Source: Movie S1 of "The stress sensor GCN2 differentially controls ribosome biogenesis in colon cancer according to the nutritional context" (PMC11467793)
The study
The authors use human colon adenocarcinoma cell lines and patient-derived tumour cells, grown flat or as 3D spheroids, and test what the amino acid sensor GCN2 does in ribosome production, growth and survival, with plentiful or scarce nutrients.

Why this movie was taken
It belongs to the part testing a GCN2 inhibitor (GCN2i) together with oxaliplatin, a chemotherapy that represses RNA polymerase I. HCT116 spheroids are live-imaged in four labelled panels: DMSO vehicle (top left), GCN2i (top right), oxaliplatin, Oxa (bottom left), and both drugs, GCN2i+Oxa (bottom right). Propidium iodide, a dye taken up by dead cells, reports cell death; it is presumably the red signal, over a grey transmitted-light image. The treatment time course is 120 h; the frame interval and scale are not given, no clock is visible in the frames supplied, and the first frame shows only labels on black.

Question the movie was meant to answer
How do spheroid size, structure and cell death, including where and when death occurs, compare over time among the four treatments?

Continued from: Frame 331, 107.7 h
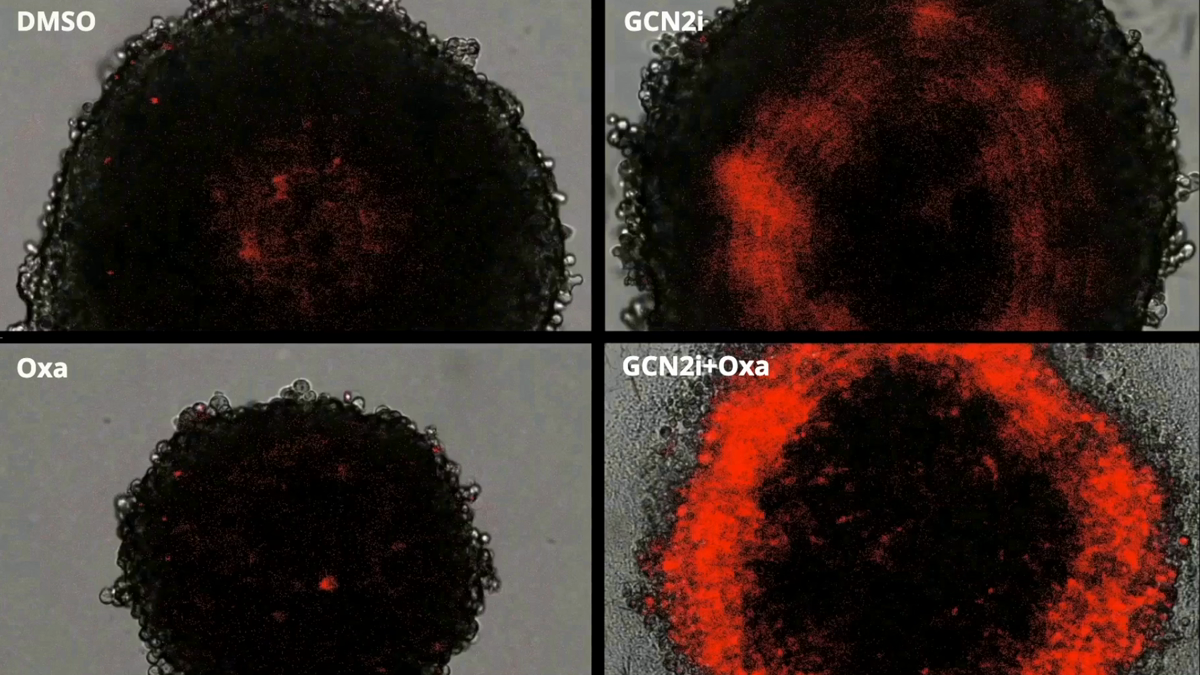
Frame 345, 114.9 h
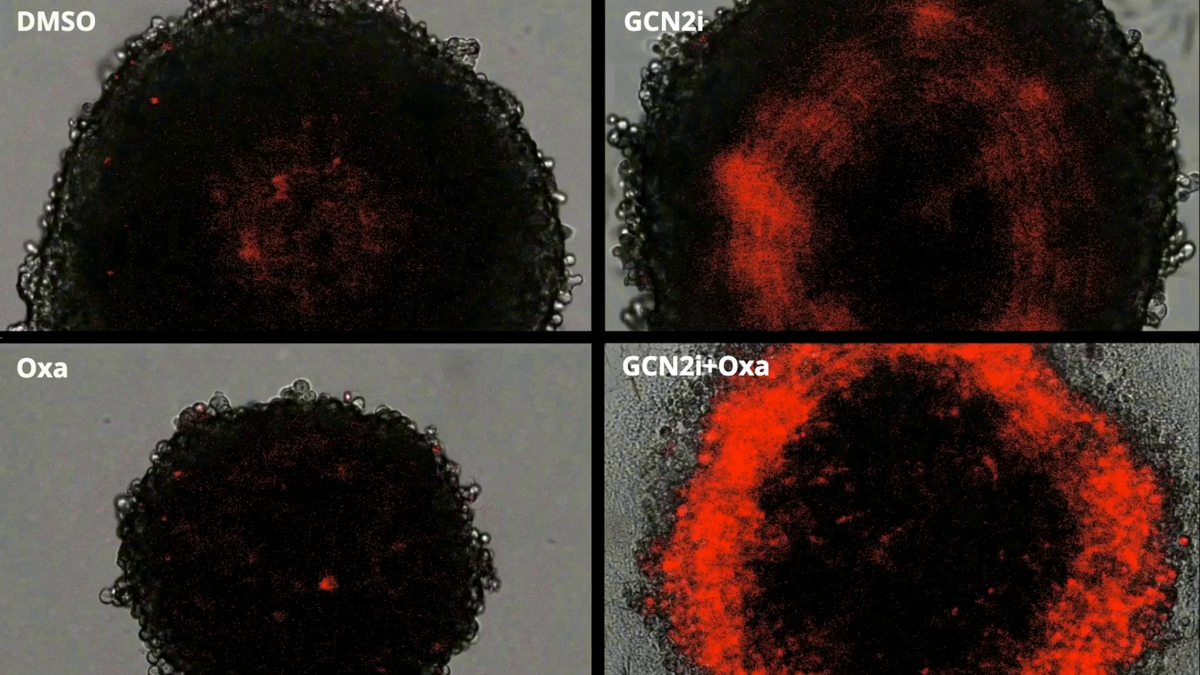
None of the HCT116 spheroids visibly changes: rim cells, halo bodies and even the fine streaks inside the GCN2i+Oxa shell keep their places, so this is almost certainly the same sampled time point held again. It cannot show that death has stopped.

The held image does show that spheroid size and survival have separated. Oxa cells form the smallest mass, about 8% narrower than at the start, yet mostly exclude propidium iodide, consistent with largely membrane-intact tissue that has lost cells or compacted. GCN2i+Oxa cells occupy a far broader mass, but much of that breadth is dead shell; the dye-dark centre is about a fifth narrower than the whole Oxa spheroid. The shell's outer edge is roughly 20% wider than when it first closed at 61.5 h, while its inner border has not advanced, so dead cells have probably loosened and spread outward while remaining caught around the mass. Width alone would therefore make the combination look milder than oxaliplatin. Whether the dark centre still holds living cells that could regrow remains unknown.

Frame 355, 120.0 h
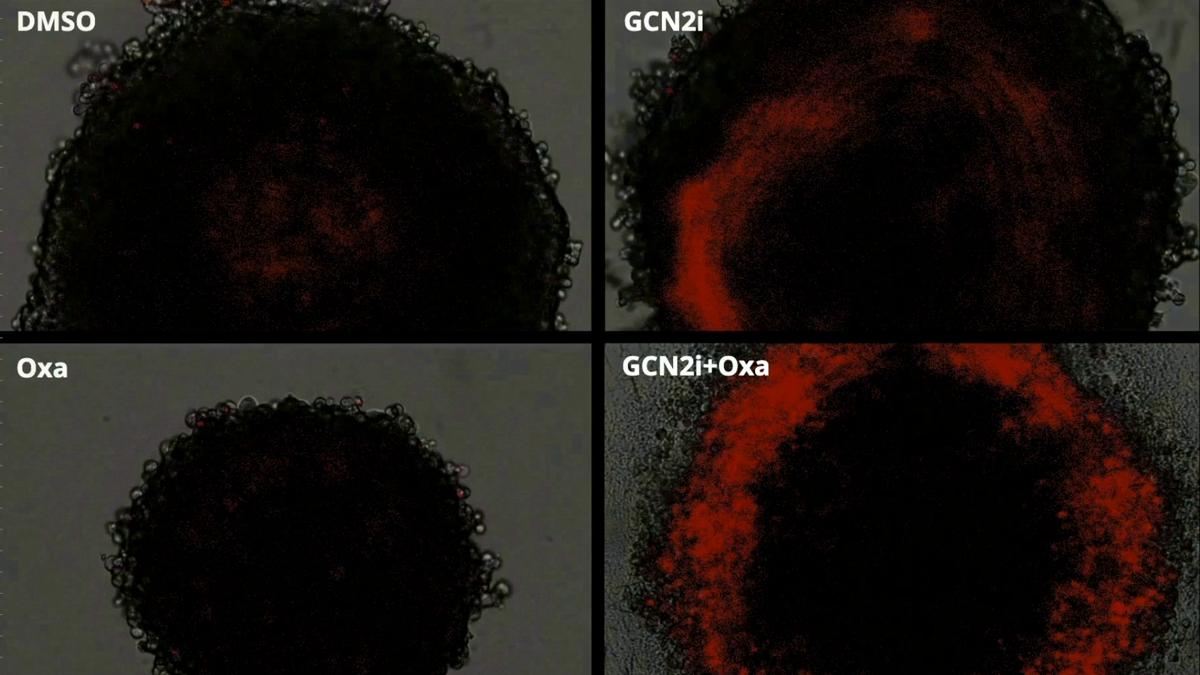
Dead cells in the GCN2i spheroid now lie closer to its surface on one side: the propidium iodide band there is narrower, sharper and brighter, and has moved outward while the rim stays cohesive and mostly dye-free. The starved zone may be expanding into outer tissue, but a tilt or focus shift is possible because the opposite side did not move similarly. DMSO cells hold a central dye patch that is still enlarging but stays confined to the core, consistent with milder core death. GCN2i cells end as the broadest spheroid, more than half again their starting width against about a quarter to a third for DMSO, so extra growth alone could deepen their starvation.

In GCN2i+Oxa, the dead shell opens a gap at its upper part and becomes patchier on one side, probably as dead cells loosen; this loss far exceeds the slight dimming of the picture. Its central streaks vanish, further weakening the case for inner death. Oxa's bright inner spot also disappears, so it was probably a loose dead cell; the tissue stays small and largely dye-excluding.

This final image appears in one step, then fades out, so the later dimming is not recovery. Together the drugs produce extensive outer-layer death that neither produces alone, but core survival and formal synergy remain unproven.

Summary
HCT116 cells adhere into dense spheroids whose outer cells meet medium and drug first. GCN2 normally helps cells adapt to amino acid shortage, while oxaliplatin damages DNA and represses RNA polymerase I. Propidium iodide reports the late loss of membrane integrity. At 0.5 h all four spheroids were compact with almost no dye, the two inhibitor-treated ones starting roughly 10% narrower, and death stayed sparse through 30.8 h. In GCN2i+Oxa, scattered death rose at 38.5 h, became widespread in the outer zone at 46.2 h and formed a nearly closed shell by 69.2 h; the stained area grew about 40-fold between 38.5 and 69.2 h and changed far less afterwards. The shell then frayed and spread outward around a dye-dark centre, without advancing inward. GCN2i cells grew fastest, by about 50% in width, and developed deep, blurred dye from 53.8 h, strengthening into a ring by 100.0–120.0 h beneath a cohesive rim. DMSO cells broadened by about 25–30% and gained a smaller central patch that enlarged from 84.6 h. Oxa cells shrank by about 7–9% in width and mostly excluded dye apart from rim cells and a faint inner patch. The movie holds only sixteen distinct images, one every 8 h if evenly spaced, so times are approximate.

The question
Partly answered. The contrast in visible death is clear: GCN2i+Oxa cells die in a dense outer shell while their rim breaks up (46.2, 69.2, 99.0 and 120.0 h). GCN2i gives weaker, deeper death under an intact rim, DMSO a late central patch, and Oxa little death in a shrinking spheroid (69.2–120.0 h). GCN2i overtakes DMSO in width from 53.8 h, and the combination's dead shell inflates its apparent size. Onset is bracketed only to within one sampling step, spheroids are cropped, and one spheroid per treatment cannot establish synergy. Because dye and light may not reach or leave the core, survival there is unknown.

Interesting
First, combination death is peripheral, whereas GCN2i and DMSO death looks internal (69.2–120.0 h). In other HCT116 spheroids oxaliplatin raised cleaved caspase-3 only in the outer rim, and poorly oxygenated inner cells survived better than their modestly lower adduct load explained (PMC2768443). GCN2 inhibition may therefore amplify oxaliplatin's own zone of action. I am confident of the visible pattern, not the cause; sections stained for Ki-67, platinum adducts, phospho-eIF2α and cleaved caspase-3 could test it.

Second, the combination's dye-dark centre persists through 120.0 h at nearly constant width, about a fifth narrower than the whole Oxa spheroid. It could hold quiescent survivors able to regrow, or simply exclude dye. My confidence in survival is low. Dissociating the core for viability and colony assays, or staining cleared sections, would test it.

Third, GCN2i cells both outgrow DMSO and develop a wider, stronger deep ring (53.8–120.0 h). They may fail at milder nutrient shortage, or releasing a brake on translation may speed growth and consumption; another GCN2 inhibitor, A92, raised protein synthesis at low micromolar doses, yet activated PERK at higher ones (PMC10491595). My confidence is high for the growth, moderate for the ring and low for the cause, since needles and opaque bodies, probably precipitate, appeared around the inhibitor-treated spheroids, one masking part of the deep signal. GCN2 knockout spheroids, amino acid supplementation and a fully soluble inhibitor dose would help decide.

